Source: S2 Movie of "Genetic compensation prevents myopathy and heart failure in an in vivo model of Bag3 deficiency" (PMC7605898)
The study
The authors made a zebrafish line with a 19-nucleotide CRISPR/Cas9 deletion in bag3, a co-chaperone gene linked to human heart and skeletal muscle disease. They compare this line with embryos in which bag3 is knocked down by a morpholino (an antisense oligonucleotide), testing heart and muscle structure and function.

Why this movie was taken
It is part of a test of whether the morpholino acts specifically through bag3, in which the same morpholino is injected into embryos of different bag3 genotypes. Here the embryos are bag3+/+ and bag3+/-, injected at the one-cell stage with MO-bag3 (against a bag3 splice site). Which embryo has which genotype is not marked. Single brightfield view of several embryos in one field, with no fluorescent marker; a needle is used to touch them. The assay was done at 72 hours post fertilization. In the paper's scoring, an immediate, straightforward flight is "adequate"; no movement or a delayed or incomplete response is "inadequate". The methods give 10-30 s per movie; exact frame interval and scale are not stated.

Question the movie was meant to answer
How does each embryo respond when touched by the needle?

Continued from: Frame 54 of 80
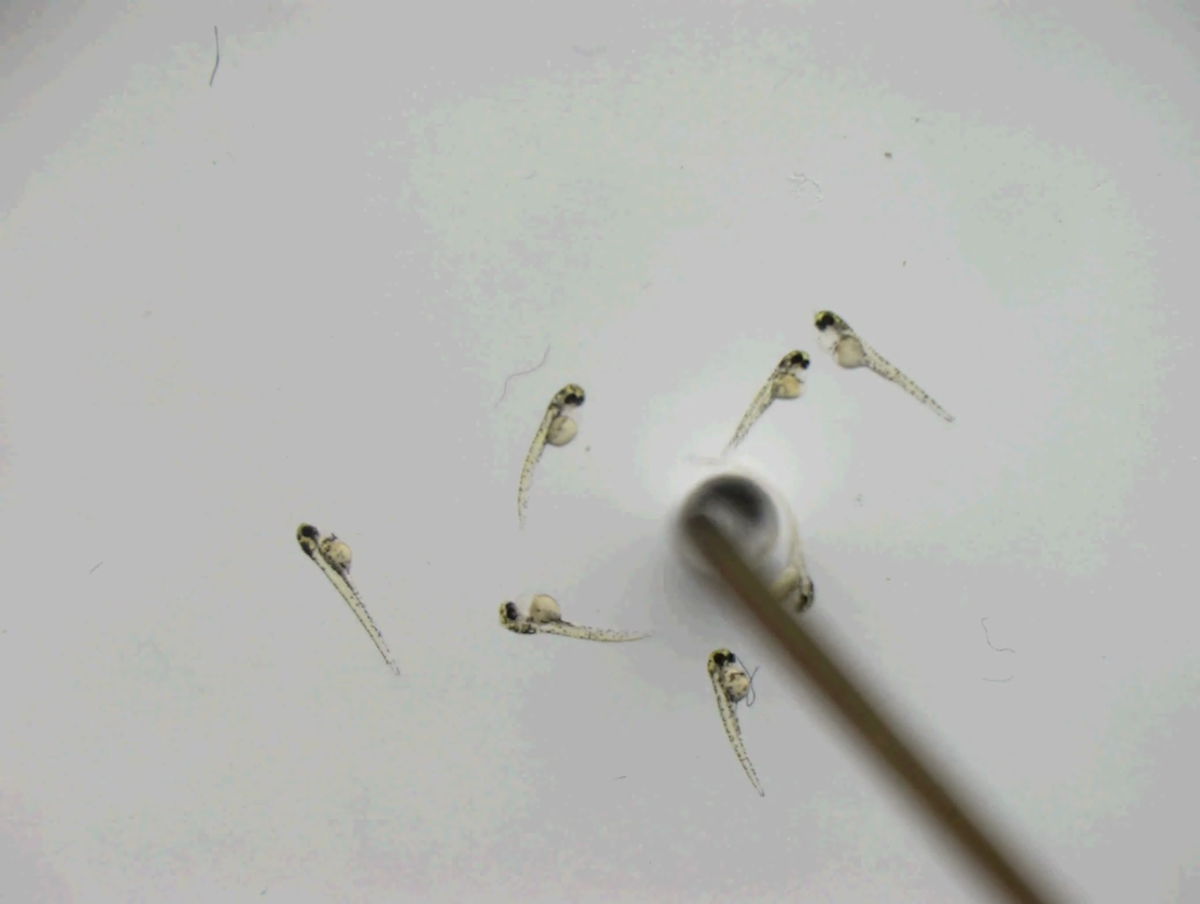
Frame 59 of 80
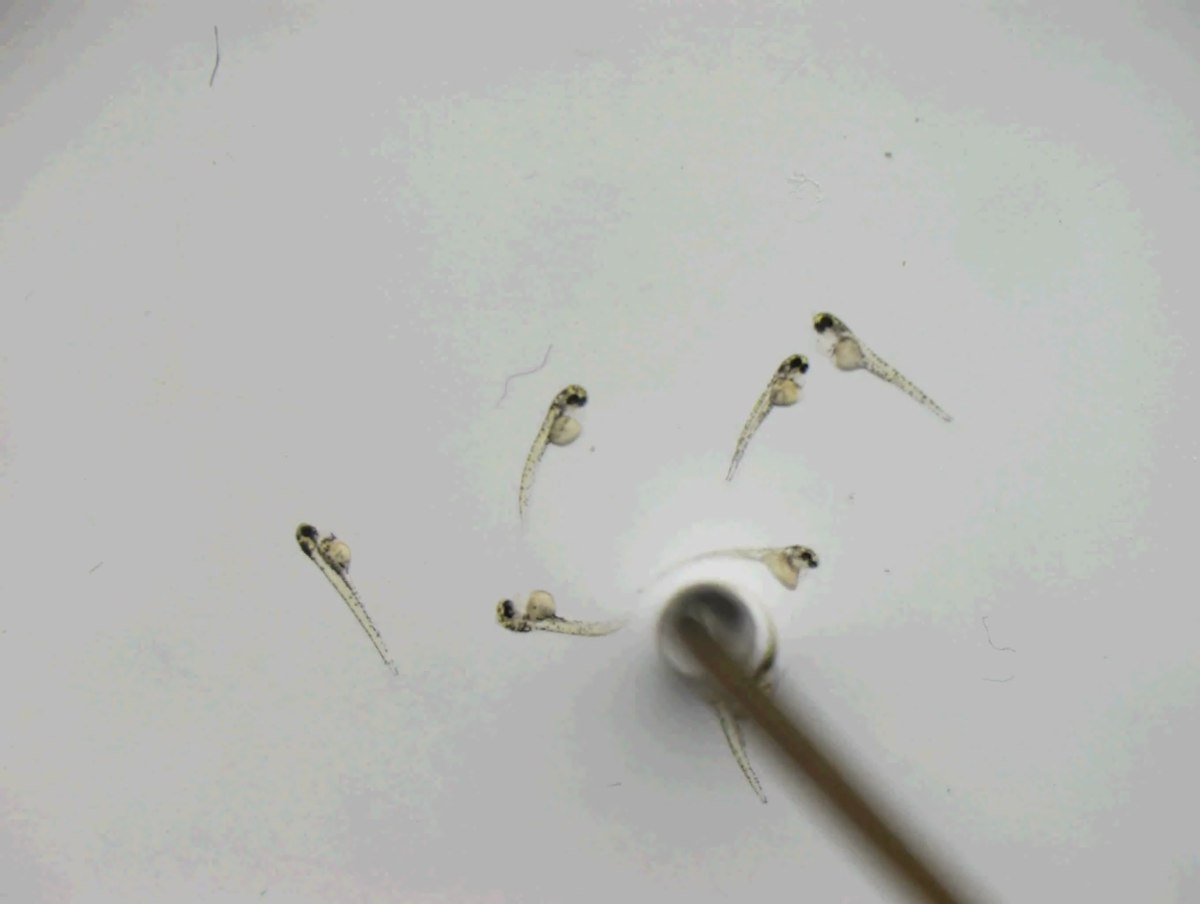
The third embryo appears to turn substantially but does not flee. Over the first three intervals its head keeps nearly the same heading, partly under the needle. Within the next interval the head swings toward the side away from the needle, although the tip has moved only slightly, and by the last frame the trunk lies across the direction it appeared to have beside the tip. This is the most response-like movement so far: a brief myotome contraction could turn the head this fast. Compared with its position before probing, however, the change is modest. The head is only about an eighth of a body length from where it rested and the body axis is turned by about 30 degrees, so much of the swing is the undoing of an optical bend as the needle crosses to the body's other side. No swim is visible, and a push or water flow could account for the rest. The tail's curve and misshapen yolk still show refraction. Even if active, the turn would be an incomplete, inadequate response, compatible with weak bag3-depleted muscle or poor neural drive.

The second embryo's tail regains its full length, confirming that its shortening was optical. The needle now covers the fourth embryo's head and yolk; its exposed tail stays almost in place, so it cannot yet be scored.

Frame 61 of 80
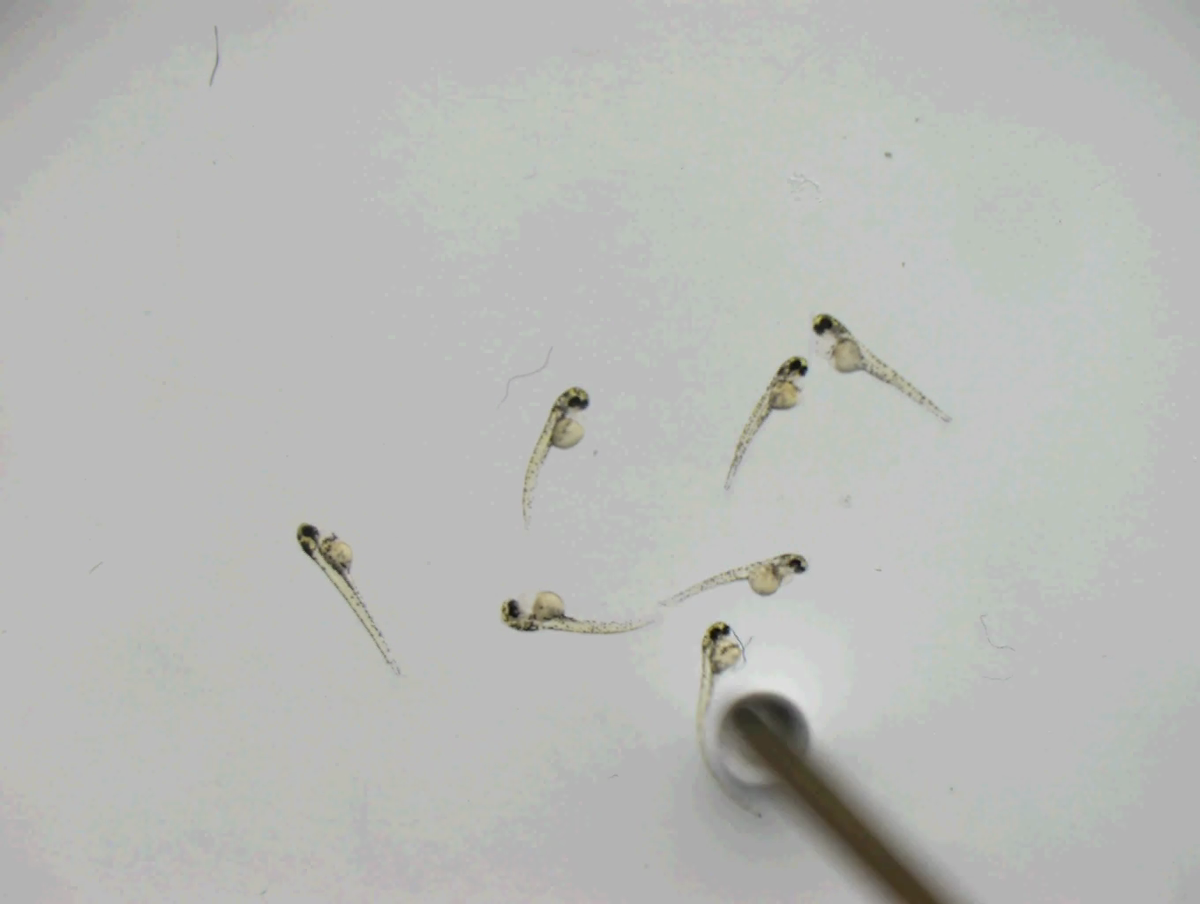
The third embryo has not escaped; it rests in its turned position while the needle moves on. Once the dimple leaves, its yolk is round and its trunk only gently curved within one interval, so the deformed yolk and much of the tail's bend were optical. Undistorted, its body axis lies about 35 degrees from its direction before probing, with the head less than a tenth of a body length from its starting place. A real but modest turn therefore remains, whether pushed or briefly muscle-driven. Without a following swim, it would probably score inadequate if touched.

The fourth embryo is now probed along its trunk and does not flee. Its tail tip hardly moves, and its head, smeared around the far side of the tip before, reappears on the other side as the needle slides tailward. That sudden switch is probably mostly refraction, like the first embryo's apparent reversal. The trunk arcs concave around the tip without tail beating, so a C-bend is unlikely, though contact is uncertain and a weak twitch could be hidden.

The others stay essentially still; the tail of the embryo beside the third only looks longer as the dimple withdraws.

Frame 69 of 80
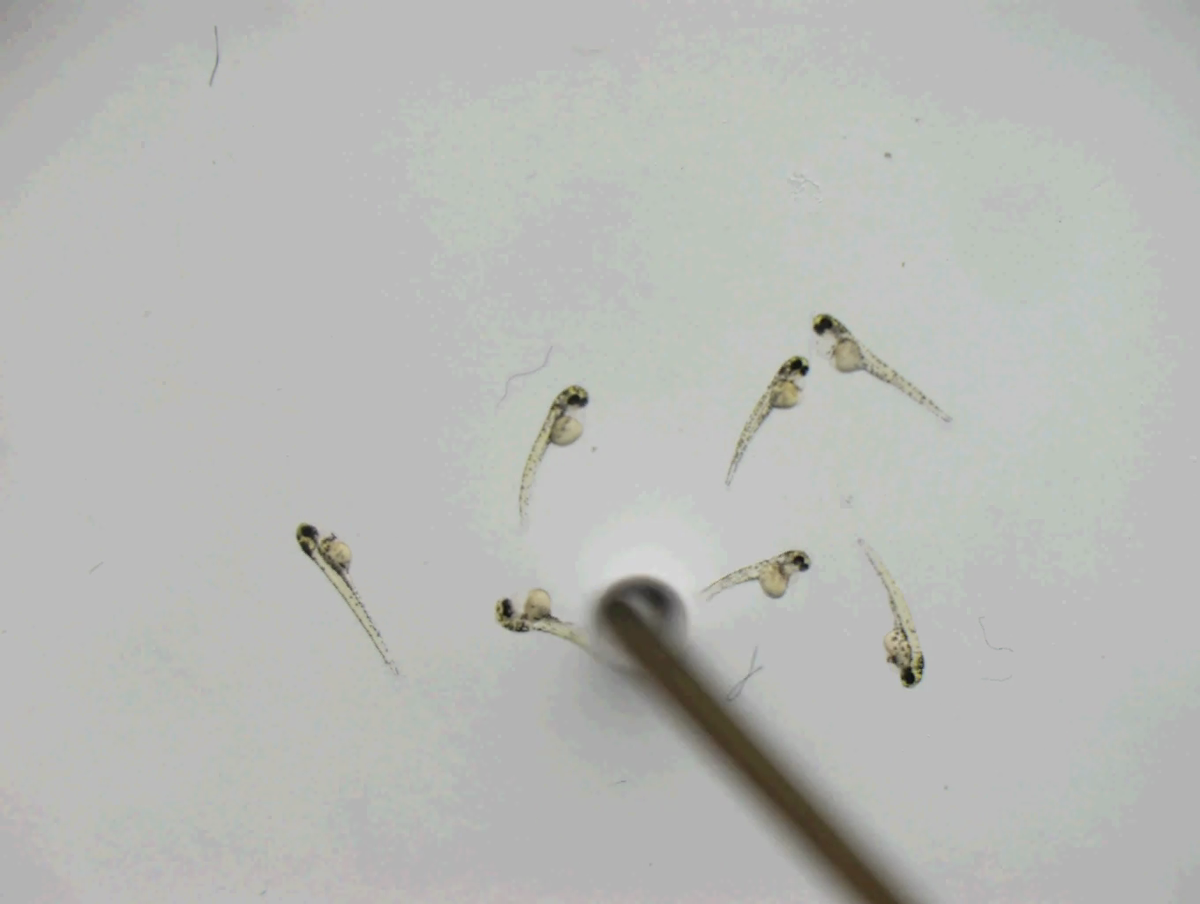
The fourth embryo now swims away, the first convincing active response here. It lies beside the needle until frame 62. In the next frame its blurred body has swung by roughly 80 degrees, with the head turned toward the side where the tip lies. By frame 64 it has passed its neighbour's head and is curving round. It then decelerates and settles by frame 66, its head about 1.2 body lengths from the start and its heading nearly reversed. The tip stays clear of the moving body, the neighbour barely moves and the loose filament beside its yolk is left behind, so myotome propulsion explains this better than a push or current. Its brainstem or spinal motor circuits can therefore recruit enough fast muscle to turn and swim, though individual tail beats are not resolved and any first bend away from the touch could fall between frames. The swim lasts only about four intervals and curves back on itself, so it is not plainly the immediate, straightforward flight that counts as adequate. The needle had been over or beside it for several frames and the moment of contact is unclear, so its score remains uncertain. Genotype or morpholino dose could underlie differences between embryos.

The needle now overlaps the neighbouring fifth embryo's tail; its slight head shift and bent trunk probably reflect displacement plus refraction, with no flight yet. The third embryo's tail merely appears shortened.

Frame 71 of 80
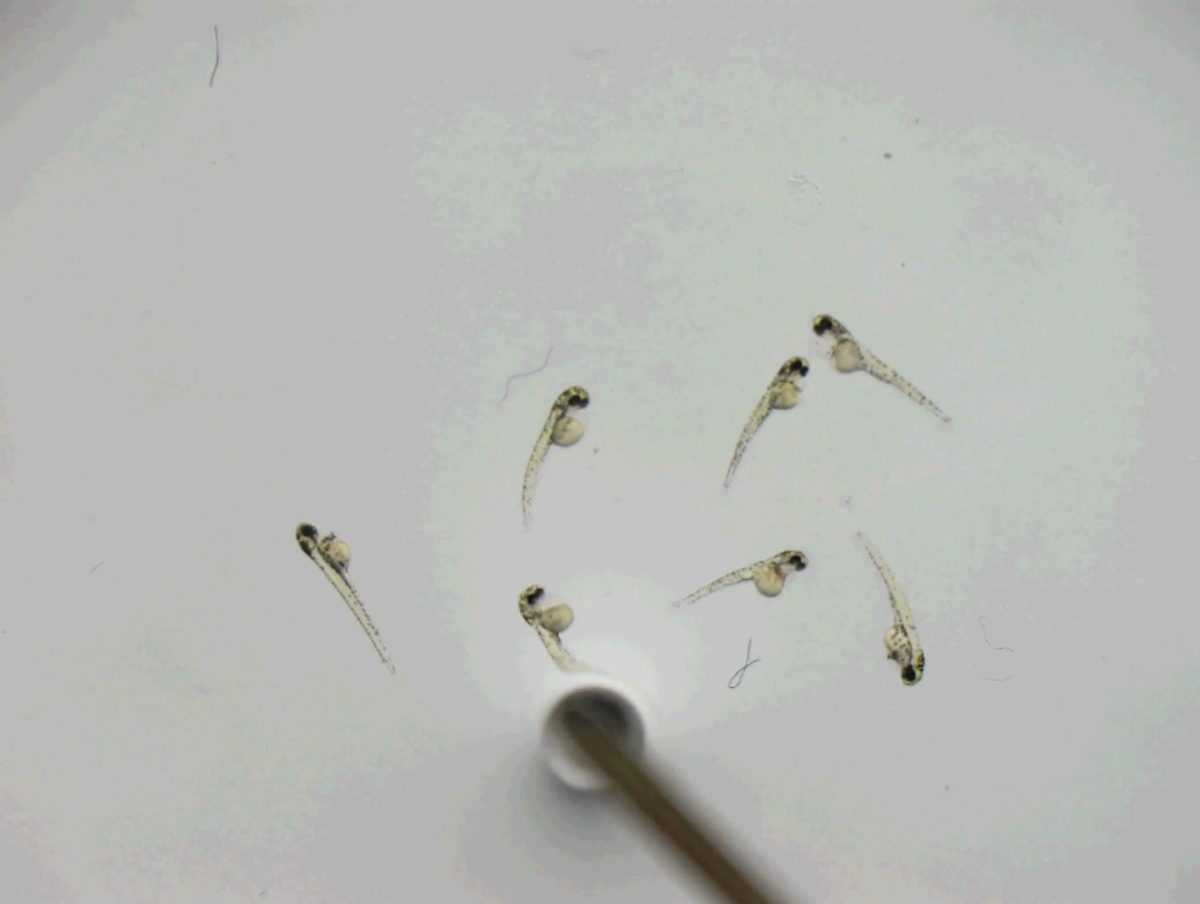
The fifth embryo swings about its front end but does not swim away. It barely changes at first. Then, within a single interval, its trunk steepens by a few tens of degrees and its head moves about a fifth of a body length, as the needle crosses from over the rear trunk to the body's other side. The visible trunk still points toward the tip, so the body turns in the direction the needle moves instead of leaving it. The dimple on that side should push the image the opposite way, so the turn is real. It fits a tail drawn along by the needle or by moving water, with refraction bending the faint tail along the rim. A brief myotome contraction could also turn the head this fast, but no swim has followed. The tail is hard to see in the bright rim, so a twitch there could be missed, and skin contact remains uncertain.

The third embryo's tail regains its full length as the dimple leaves, confirming that the shortening was optical. The fourth embryo, having swum once, rests in place, and the others show no flight.

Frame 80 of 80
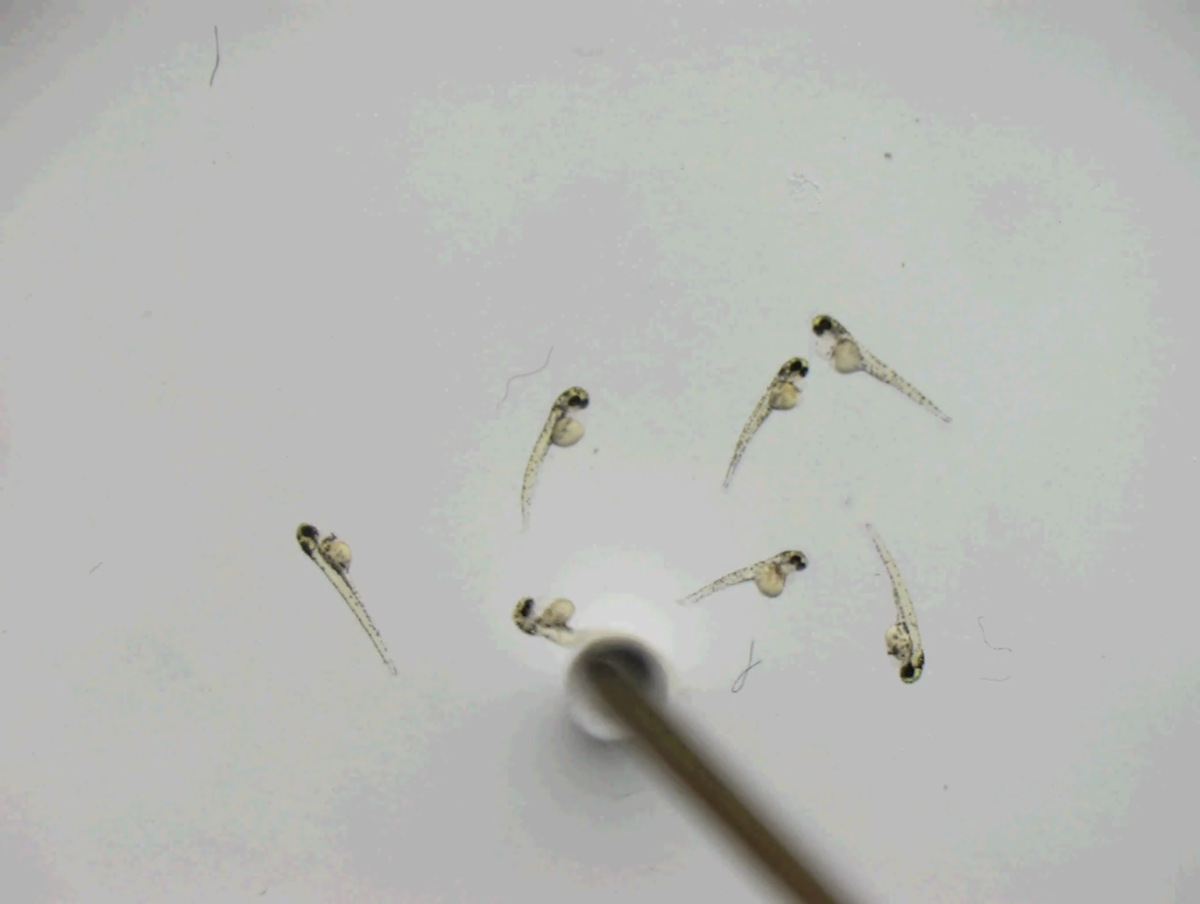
The fifth embryo still does not flee, although the needle works back and forth over its rear body until the movie ends. Its head stays within a small fraction of a body length while its trunk follows the tip. As the needle comes alongside, the trunk bends along one side of the dimple; once the needle crosses back, it appears on the other side, with the head turning in the last interval. Both arcs are concave toward the tip and the yolk becomes elongated, so refraction plus some pushing explains this better than alternating myotome contractions. A weak twitch remains possible, and contact is still not directly visible.

If touched, this embryo also looks inadequate, though the movie ends before its probing does. Of five probed embryos, only the fourth visibly swam. That fits impaired muscle after bag3 knockdown, but not muscle over neural failure. Whether the morpholino acts specifically requires comparison with injected bag3-/- embryos and uninjected controls. The two remaining embryos stay still, apparently untested.

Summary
At 72 hpf, skin touch normally excites Rohon-Beard or trigeminal neurons. These drive hindbrain and spinal circuits, which make the myotomes bend the body and then beat the tail. Bag3, known as an Hsp70 partner that helps clear damaged muscle proteins, probably matters most at that last step.

Seven embryos started at rest, and five were probed in turn. The first (frames 1–34) did not flee; it was turned by about 15 degrees, then swung back at frame 39, probably with moving water. The second (about 35–52) was shifted by about a fifth of a body length but ended in its original direction. The third (about 53–60) ended turned by about 35 degrees, actively or by a push, with its head nearly in place. The fourth (about 59–66) stayed beside the needle at first, then between frames 62 and 66 turned sharply, swam about 1.2 body lengths and nearly reversed its heading. The fifth (about 67–80) was turned with the needle but had not fled when the movie ended. Most dramatic bends were refraction: yolks rounded again when the dimpled water surface moved away, and even a never-probed embryo appeared to shift away from the nearby tip and then return exactly. Two embryos were apparently never probed. Intervals in seconds are unknown.

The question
The movie answers this partly. Four of the five probed embryos showed no flight: the first (frames 1–35), second (35–52), third (53–61) and fifth (67–80, still being probed at the end). They would probably score inadequate if touched. The fourth swam (62–66), but it had first stayed put under or beside the needle and its path curved back, so whether it would count as an immediate, straightforward flight is unclear. Two embryos cannot be scored. Skin contact was never directly visible, and brief twitches could be hidden by the needle or fall between frames.

The paper's companion movies give a useful contrast. Two bag3+/+ or bag3+/- embryos injected with a different morpholino (MO-bag2) swim out of the field after the needle comes to them. A bag3-/- embryo given the same MO-bag3 swims several body lengths and out of view. Stillness here therefore fits a loss of motor performance that needs an intact bag3 target, although needle placement and view differ between movies and these are few embryos. It cannot separate muscle from neural failure.

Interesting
The fourth embryo swam where four others did not, so sensory-motor circuits and fast muscle can still work after injection. Its swim was short beside those in the companion movies. Genotype, morpholino dose or touch strength could explain this. The swim is clear; its cause is a guess. Genotyping each embryo, measuring bag3 splicing and filming calibrated touches at high speed would test it.

The swimmer and the untouched embryo farthest from the needle appear to have more dark pigment over the yolk, and little clear space between head and yolk. This might mark milder knockdown or less delayed development. Confidence is low: the embryos lie at different angles, a rough measure of yolk pigment did not separate these two from the rest, and only one of the two was tested. Blinded staging, pigment and edema scores could be compared with touch response and splicing.

Several embryos, notably the first, third and fifth, show clear space between head and yolk, possibly pericardial edema. The paper's heart movie of a wild-type embryo injected with MO-bag3, captioned as showing reduced contractility, has a small heart in a wide clear pericardial space, which makes this reading more plausible. Confidence is moderate, because no heart is resolved here and morpholino toxicity could also cause it. Lateral high-speed heart imaging, bag3 mRNA rescue and a p53 morpholino control would help.

